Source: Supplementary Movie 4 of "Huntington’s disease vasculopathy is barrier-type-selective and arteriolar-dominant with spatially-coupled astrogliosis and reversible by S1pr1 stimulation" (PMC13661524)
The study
The authors use two-photon microscopy through a cranial window in anaesthetised mice to examine brain vessels in R6/2 mice, which carry mutant human huntingtin, and in wild-type (WT) littermates, at 23-24 weeks of age (late-stage disease in R6/2).

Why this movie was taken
It is a qualitative look at cortical vessel dynamics over time, without induced stimulation. Left, WT; right, R6/2. Top panels: time-lapse, with vessels in green; the tracer is not named for this movie, but the 7.5 min interval matches the recordings with fluorescent albumin (BSA-Alexa 488) injected into the blood. Bottom panels: a time-colour-coded map of the same fields, from red (0 min) to purple (85 min), meant to show changes in vessel diameter during the recording. Labels name one arteriole and one venule in each field. Arrowheads in the top panels were added by the authors as markers. The clock runs from 0.0 to 82.5 min; many movie frames are repeats. Scale bar 20 µm.

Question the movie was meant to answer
How do the outlines of arterioles and venules behave over time in WT and R6/2 mice?

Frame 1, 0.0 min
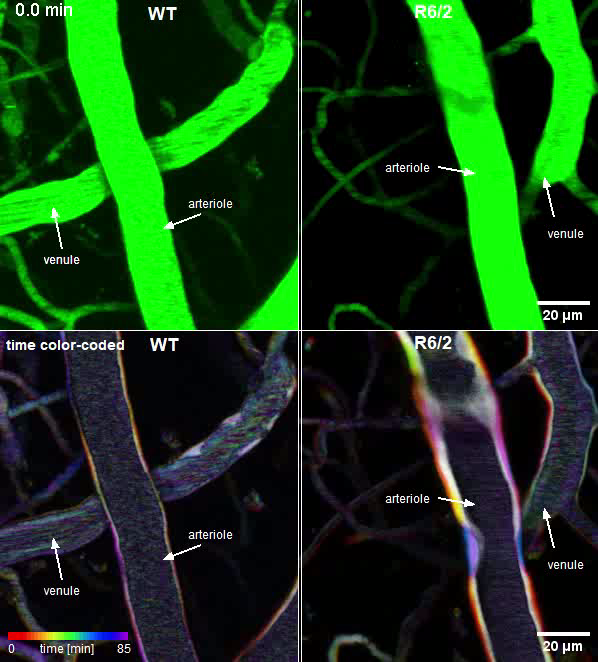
The system is the surface and upper cortical circulation of an anaesthetised mouse. Arterioles deliver blood, capillaries exchange with the tissue, and venules drain it. Arterioles are wrapped in contractile smooth muscle, whose calcium-driven tone sets lumen diameter and so resistance and flow; healthy arterioles also show slow, spontaneous vasomotion. Venules have little contractile muscle and mostly follow pressure passively. The tracer, probably fluorescent albumin, fills plasma, so the movie reports the lumen's outline, while the muscle itself is unseen. With no stimulus given, it asks whether resting tone is steady in late-stage R6/2 mice, where mutant huntingtin could act on the vessel wall or on the neurons and glia that regulate it.

At the start, both arterioles are open, smooth-edged and similarly wide, just under 20 µm, with no focal constriction. Blood is moving: dark streaks in the venules are red cells excluding tracer. The tissue between vessels is dark, so no gross leak is evident. A dim band crosses the upper R6/2 arteriole, perhaps shadowed by an overlying structure. The time-coded map already sums the whole recording, and its broader, uneven fringes along the R6/2 arteriole indicate that its edges will move more than the WT's.

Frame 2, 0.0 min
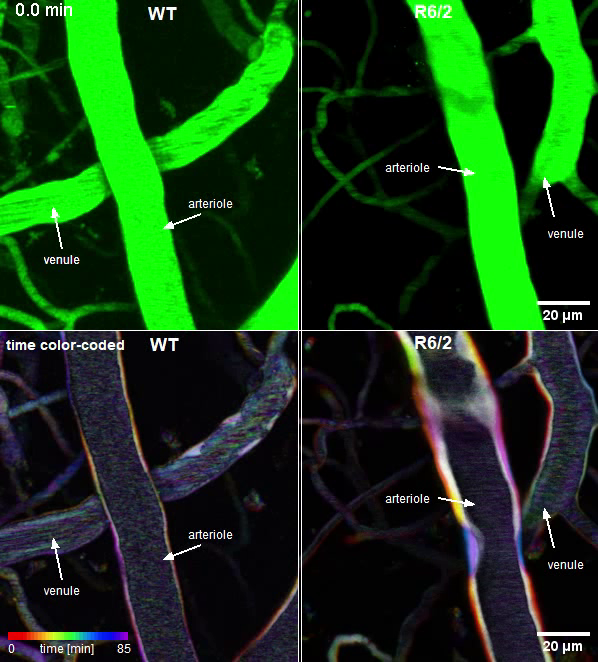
The vessels have not moved. The clock still reads 0.0 min, so this is the same physiological moment, and both arterioles and both venules keep their starting outlines. Nothing can be read yet about tone, vasomotion or flow.

The summary map does refine the expectation for R6/2. The fringes on the arteriole's walls carry different time codes at different levels: a short segment below the arteriole label is coded alike on both walls, from one end of the scale, while the stretch above it and the trunk below it carry codes mostly from the other end. The code alone does not say whether a place was gaining or losing lumen. If the map reflects true wall movement, neighbouring smooth muscle segments therefore change calibre at different times or in opposite directions, rather than the whole vessel relaxing or contracting evenly, as a pressure change would tend to cause. The pale band across the upper lumen suggests that signal there also varies, so my earlier idea of a fixed overlying shadow may not be sufficient; local narrowing or a shift in depth is possible.

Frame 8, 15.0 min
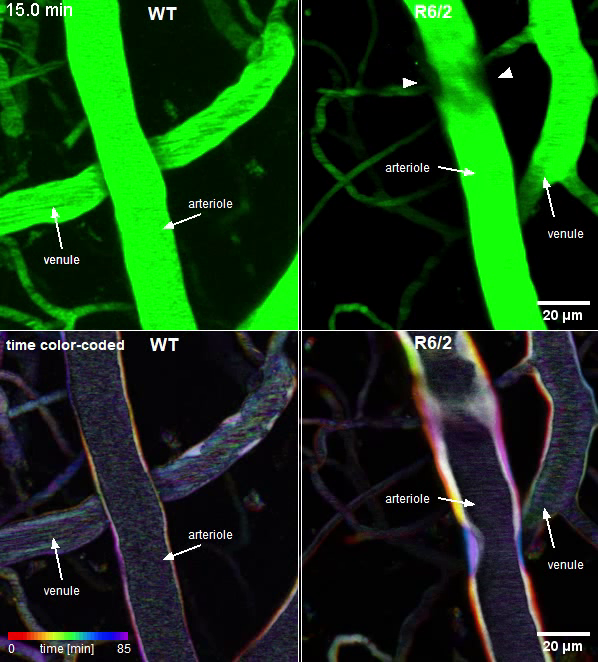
A short stretch of the R6/2 arteriole has narrowed sharply, while the vessel on either side stays open. Between the arrowheads both lumen edges have moved inward: the well-filled lumen has fallen from about 21 µm to 10-13 µm, a loss of some 40-50%, with a fainter, patchy rim around it. The narrowest point lies about 10 µm from the dim band seen at 0 min, and the band keeps its place, so the two need not be the same thing. The 7.5 min time point is not shown, so the pinch could have begun at any time in the last 15 min.

A fall in perfusion pressure should affect the whole segment, and the trunk below has kept its 20 µm, so a local ring of smooth muscle is probably contracting, perhaps through raised calcium that is not spreading along the wall. The blurred edges would fit a wall that moved during acquisition, but a local dip out of the imaged depth could add to the dimming.

No other vessel narrows. The R6/2 venule and the WT arteriole are even slightly wider than at 0 min, by roughly 5-10% and along their length, which could be a small passive or depth-related change; the WT venule keeps its calibre. One animal's vessel cannot establish a genotype effect.

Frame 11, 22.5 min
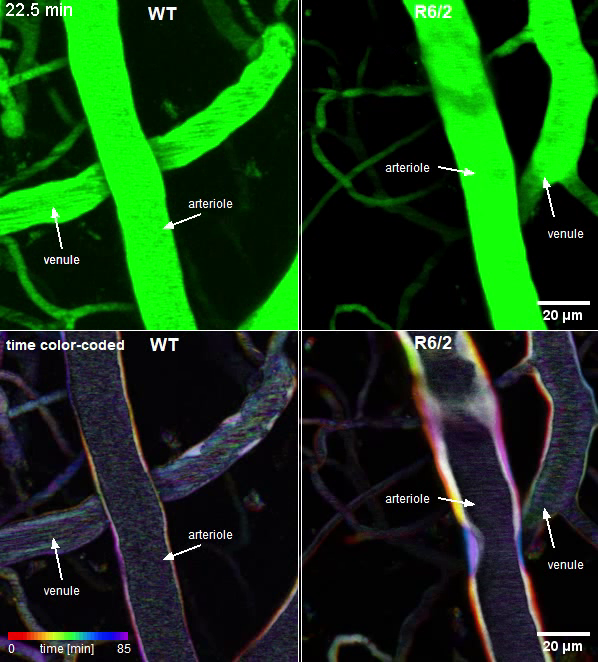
The pinched R6/2 arteriole has reopened. Where the lumen had lost nearly half its width at 15.0 min, both walls have moved back outward to about 21 µm, its starting calibre, and tracer again fills the vessel nearly edge to edge. Recovery within one 7.5 min interval, with no stimulus given, argues against a fixed stenosis or a lodged clot. It fits a transient contraction of a few smooth muscle cells, which have probably lowered their calcium and let myosin disengage, although calcium is not measured here. The sampling is too sparse to show how fast they relaxed or whether they cycled in between.

The dim band persists across the reopened lumen in its original place, so it does not depend on the contraction: an overlying shadow or a dip in depth is likely.

The upper half of the arteriole is now slightly wider than at 0 min, by up to a tenth, perhaps an early sign of falling tone there. Its lower trunk and both venules keep essentially the same calibre, while the WT arteriole gives back most of its slight widening, evenly along its length. The large change, like the contraction, was local rather than pressure-driven.

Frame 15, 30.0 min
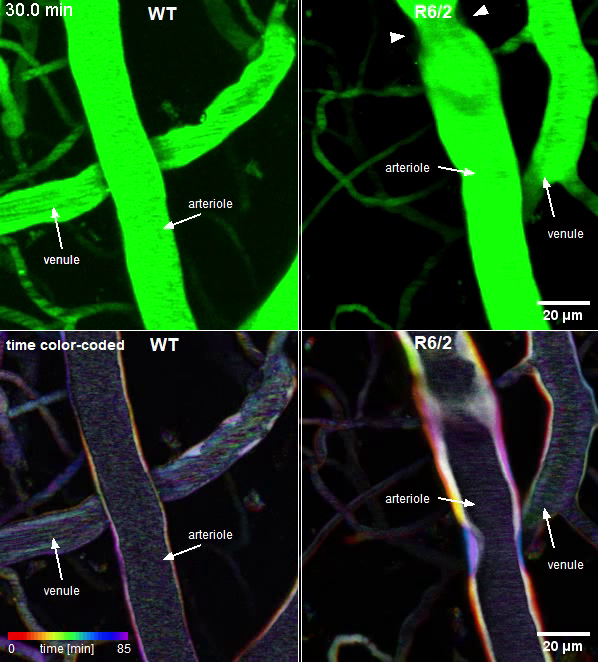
The R6/2 arteriole has dilated along most of its length while its upper end contracts. Between the arrowheads the lumen has tightened to about 16 µm, roughly three-quarters of its width at 22.5 min. Just below, the stretch that had been pinched at 15.0 min now bulges to about 29 µm, a third wider than at 22.5 min; the next stretch has gained about a fifth and the lower trunk about a tenth, with only a shallow waist near the arteriole label.

The widespread widening suggests a partly shared loss of tone, but the opposite change at the upper end points to local muscle control: one group of smooth muscle cells is probably contracting while its neighbours relax, as if the electrical or calcium coupling that normally coordinates them were weak. Flow direction is not shown, so if the bulge lies upstream of the pinch, trapped pressure could contribute by stretching it. The contracting site is about 25 µm from the one at 15.0 min, which has gone from the narrowest to the widest part of the vessel.

In the WT venule one wall is indented by about 3 µm beside a small, ringed body, probably a cell lodged against the wall, such as a leukocyte excluding tracer, though cells are not labelled. The R6/2 venule and WT arteriole keep their calibre.

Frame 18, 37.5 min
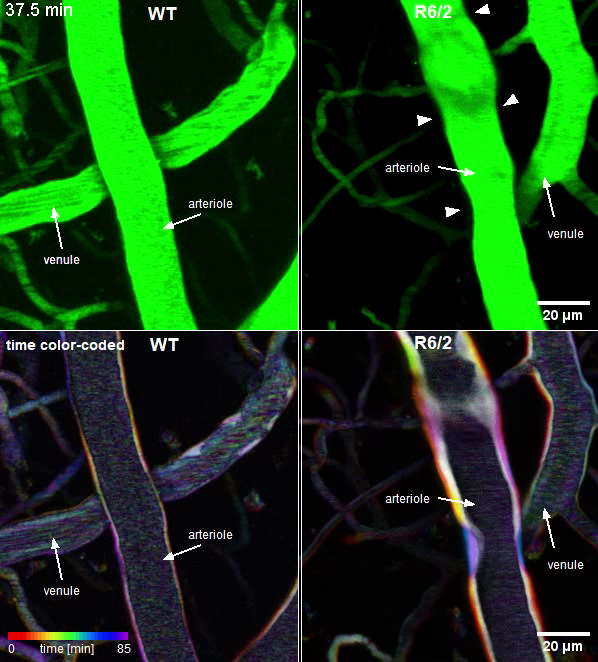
The R6/2 arteriole has regained tone along most of its length, and a new site of contraction has appeared while the upper one relaxes. The upper pinch has reopened to its width at 22.5 min. The stretch just below the dim band has lost a fifth and the trunk about 7%, so both are back near their starting calibre; only the bulge above the band stays about a quarter wider than at 0 min. About 75 µm along from the old pinch, a new waist has lost a quarter of its width, to 17 µm, with both walls drawn inward, and it is the only place now clearly narrower than at the start.

The return of the middle and lower segments together suggests a shared rise in tone, with a few cells at the waist contracting beyond it. In mouse cortical arteries conducted dilation travels at about 4 mm/s [PMC12337775], which would cover this distance in about 20 ms, so a lasting patchwork suggests separate local control, though the 7.5 min sampling could hide faster events. Redistributed pressure may also contribute.

Some nearby capillaries changed visibility, hinting at a small depth shift, but that would hardly reopen one segment while narrowing another. The indentation in the WT venule has gone, as if the cell there had moved on. The R6/2 venule and WT arteriole hold their calibre.

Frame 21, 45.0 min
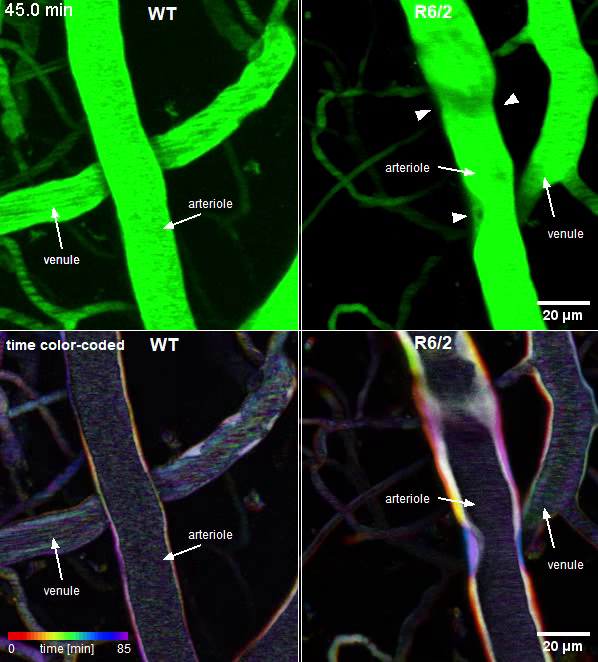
The waist in the R6/2 arteriole holds its contraction, and one of its walls now appears to be moving. The well-filled lumen there has shrunk from about 16 µm to 12-14 µm, nearly all of it from one wall, but a dim, patchy rim still fills the space out to the contour seen at 37.5 min. The muscle on that side may be contracting further, but the double contour fits a wall caught at more than one position during acquisition, or lumen lying partly out of the imaged depth, so how far it has tightened is uncertain.

At the dim band the lumen also narrows slightly, back to its starting width, while the upper end, pinched at 30.0 min, has relaxed by another eighth to about 25 µm. Tone is thus falling at one end of the vessel and held or rising at the waist, and a simple travelling wave fits less well. The waist has now lasted across two time points, unlike the 15.0 min pinch.

A capillary loop has come into view, so depth may have shifted again. The WT venule has a shallow indentation of about 2 µm on the wall opposite the one indented at 30.0 min, again about the size expected of a cell at the wall. The WT arteriole and R6/2 venule keep their calibre.

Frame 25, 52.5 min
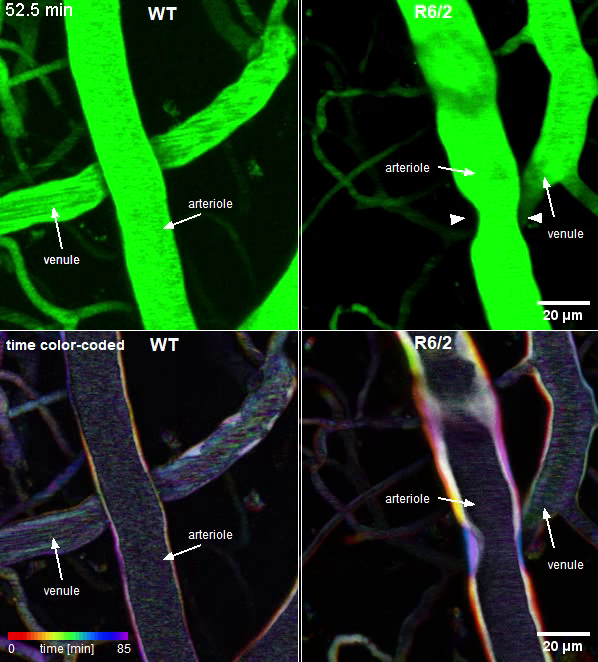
The R6/2 arteriole has relaxed on both sides of a contraction that persists. The stretches above the waist have widened by roughly a fifth and the trunk below it by about an eighth, and the site near the dim band has reopened by a sixth, yet the waist stays tight at about 16 µm, under two-thirds of the width just above it. Smooth muscle there is probably holding tone, now across three time points, while its neighbours lose theirs. That looks like sustained local contraction, and it cannot be a shared response to pressure, though pressure behind the constriction could help stretch whichever side lies upstream.

Both walls now curve inward with crisp edges, as a contracting ring would draw them, and the dim rim seen at 45.0 min has gone, so that wall has probably settled at its inner position. The narrowest point has settled a few micrometres further toward the trunk. Much of the deeper contour comes from the neighbours' dilation rather than from further narrowing.

The widening resembles that at 30.0 min, but this time the waist is excluded from it. The R6/2 venule and WT arteriole keep their calibre, and the indentation at 45.0 min in the WT venule has gone.

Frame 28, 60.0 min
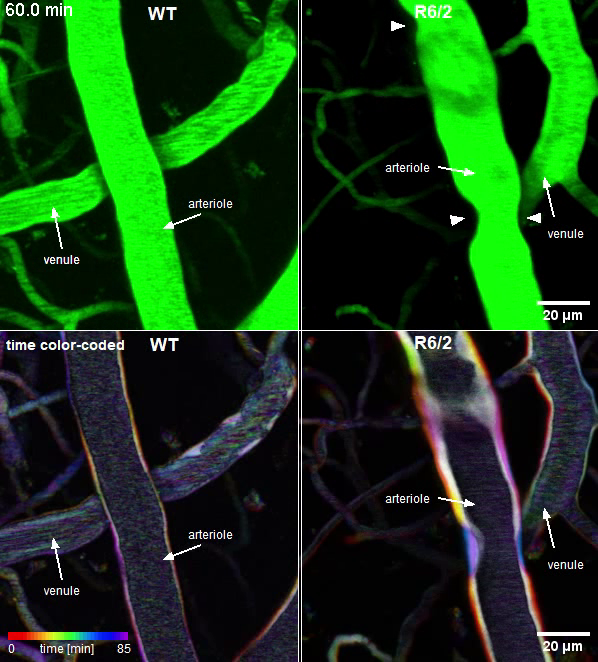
The R6/2 arteriole is gaining tone at a second site while its waist stays contracted. At the upper end, near the 30.0 min pinch, one wall has drawn inward by about 3 µm and the opposite wall barely moves, so the lumen there falls by about an eighth. The waist keeps its 16 µm calibre and crisp, curved walls for a fourth time point, so its smooth muscle has probably held tone for at least 22.5 min. The stretches between the two sites and the trunk below stay wide, or widen by a few per cent.

Renewed narrowing at the upper end, with the waist unchanged, fits separate muscle groups, each on its own timing, better than a single zone of contraction moving along the vessel. With only one wall moving, and that wall blurred, a small tilt or change in depth could contribute, since the capillary loop has partly faded again.

The R6/2 venule and both WT vessels keep their outlines. The changing red-cell streaks in the WT venule are consistent with continued flow; they stand out more as tracer signal falls.

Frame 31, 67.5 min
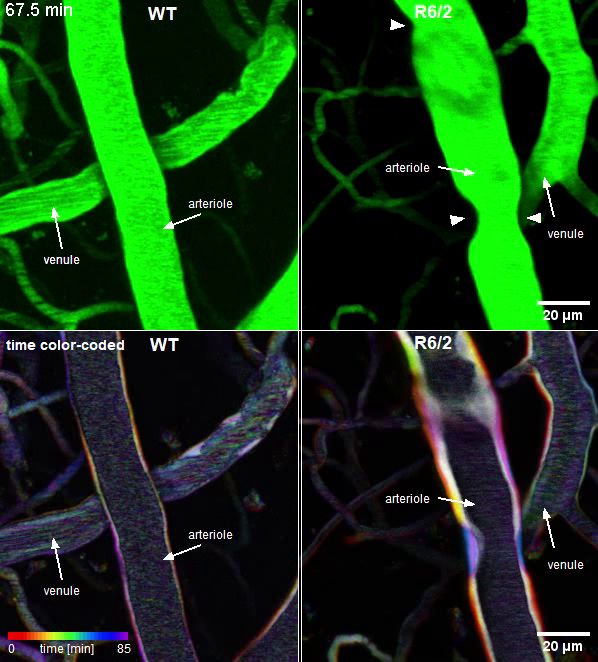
The R6/2 arteriole is relaxing along its upper stretch while the muscle at the waist still holds. Around the dim band and in the bulge above it both walls have moved outward, widening the lumen by roughly a tenth, to as much as 30 µm. At the upper arrowhead the narrowing seen at 60.0 min has eased by about half, leaving a shallow notch, so the muscle there seems to have gained tone briefly and then partly let go.

The waist stays crisp and unchanged at 16 µm for a fifth time point, at least 30 min. Contraction this long probably depends on maintained calcium or calcium sensitisation in a few muscle cells, though neither is measured, and the wider neighbour makes it look deeper. If the widened stretch lies upstream, raised pressure could be helping to distend it.

The R6/2 venule and WT arteriole keep their calibre. In the WT venule, one wall carries an irregular notch 2-3 µm deep, about the size of a leukocyte, at a different place from the indentations at 30.0 and 45.0 min. With little contractile muscle there, cells that lodge briefly at the wall and exclude tracer are the likelier explanation for such shifting notches, but a depth shift could also contribute.

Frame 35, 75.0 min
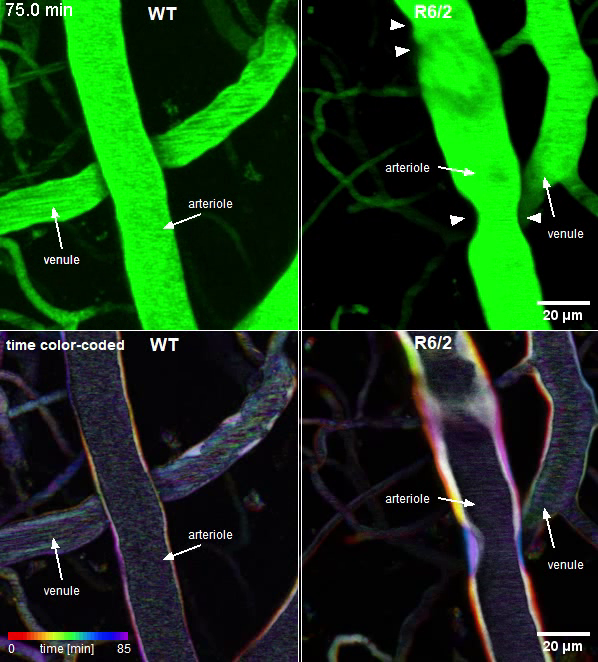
The upper R6/2 arteriole is regaining some tone at one spot while the waist stays contracted. About 25 µm above the dim band, by the lower of the two upper arrowheads, one wall has drawn inward by about 3 µm and blurred, and the opposite wall has come in by about 1 µm, so the lumen is about 15% narrower than at 67.5 min. This is a few micrometres further down the vessel than the narrowing at 60.0 min. Weak, repeated contraction of small muscle groups is probable, though a tilt in depth could contribute, as the capillary loop has changed again.

The waist keeps its calibre for a sixth time point, at least 37.5 min, and the bulge and trunk around it stay wide. Its smooth muscle can evidently hold while a neighbouring segment fluctuates, which again favours local control over a shared pressure change.

In the WT venule the notch has gone and the wall is smooth. A leukocyte detaching would fit, but nearby WT capillaries also changed visibility, so a depth shift remains possible. The WT arteriole and R6/2 venule keep their calibre.

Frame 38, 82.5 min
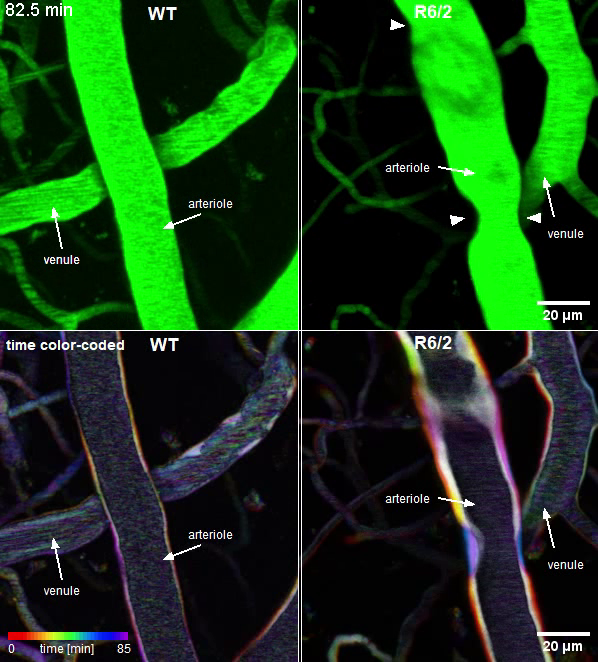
The muscle near the upper end of the R6/2 arteriole has let go again, while the waist ends the recording still contracted. The upper wall has moved back out by about 3 µm and its partner by 1-2 µm, fully undoing the narrowing at 75.0 min. Inward and outward shifts at successive time points suggest repeated local changes in tone, but 7.5 min sampling cannot give their true rhythm, and slight tilt remains possible. The lower trunk has gone on widening and is now about a quarter wider than at 0 min.

The waist keeps about 60% of the width just above it for a seventh time point, 45 min after it appeared. Two behaviours in one vessel, one fluctuating and one sustained, favour separate local control of smooth muscle; its cause, in muscle, endothelium or nearby neurons and glia, is not shown.

The WT arteriole has kept a smooth outline throughout, although it is now roughly a tenth wider than at 0 min, evenly along its length. One WT venule wall is slightly scalloped again, which fits cells passing or pausing at the wall, or depth shifts. With one field per genotype, the contrast is only illustrative.

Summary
Cortical arterioles set resistance through ringed smooth muscle, while venules mostly follow pressure. The plasma tracer outlines only the lumen, so muscle tone is inferred. In the unstimulated WT field, the arteriole stayed smooth, drifting only about 10% wider, evenly along its length. The R6/2 arteriole began equally smooth, at about 20 µm. By 15.0 min one spot had lost some 40-50% of its lumen, and it reopened by 22.5 min. At 30.0 min the upper end tightened while the rest of the vessel dilated by 10-35%. By 37.5 min most of it had returned to its starting calibre, but a new waist had formed, which lasted to 82.5 min.

From 52.5 min the vessel dilated again around the waist. At the end the waist is about 20% narrower than at 0.0 min, whereas the trunk below it is about 27% wider and the stretches above about 30-45% wider. Smooth muscle therefore probably relaxed along most of the vessel while a few cells gained and kept tone. The vessel-wide swing at 30.0-37.5 min looks partly shared, but opposite changes in adjoining segments point to local control; redistributed pressure may contribute.

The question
The movie answers it clearly for these vessels but only partly for the genotypes. The WT arteriole stays uniform from 0.0 to 82.5 min. The R6/2 arteriole becomes irregular: a transient pinch at 15.0 min, tightening beside bulging at 30.0 min, a waist from 37.5 to 82.5 min between widened segments, and brief narrowings of its upper end at 60.0 and 75.0 min. Its broad time-coded fringes agree, against thin ones in WT, although the codes fit the recording best when read in the reverse of the printed order. The R6/2 venule widened about 10% before 15.0 min and then held steady. The WT venule kept its calibre apart from brief notches, 2-3 µm deep, at changing places. One field per genotype, under anaesthesia, sampled every 7.5 min with that first time point missing, cannot establish a genotype effect, its cause, or the true rhythm.

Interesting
1. The R6/2 waist owes about as much to its neighbours' dilation as to its own narrowing. Resting tone may be failing along most of the wall. I am fairly sure of the widths, but not of the mechanism. Smooth muscle calcium imaging with simultaneous diameter measurement would show whether the waist is active while its neighbours are quiet.

2. The waist stayed in place for 45 min while nearby segments fluctuated, and the spot pinched hardest at 15.0 min became the widest. Weak coupling between wall cells, or a local structural or neural influence, could explain this. Confidence is high for persistence, low for cause. Local vasodilator application, conducted-response tests and later staining of smooth muscle, gap junctions and matrix would help.

3. The WT venule is indented at 30.0, 45.0 and 67.5 min, at different places, once beside a small ringed body. Leukocytes pausing at the wall would explain this; confidence is moderate. A leukocyte label and faster imaging would decide.

4. A dim band in the upper R6/2 arteriole keeps its place and later forms part of a ring around a brighter patch, as the vessel widens. The dilating wall may be bulging in depth, or an overlying structure may be shadowing it. Confidence is low; repeated z-stacks with a wall label would decide.

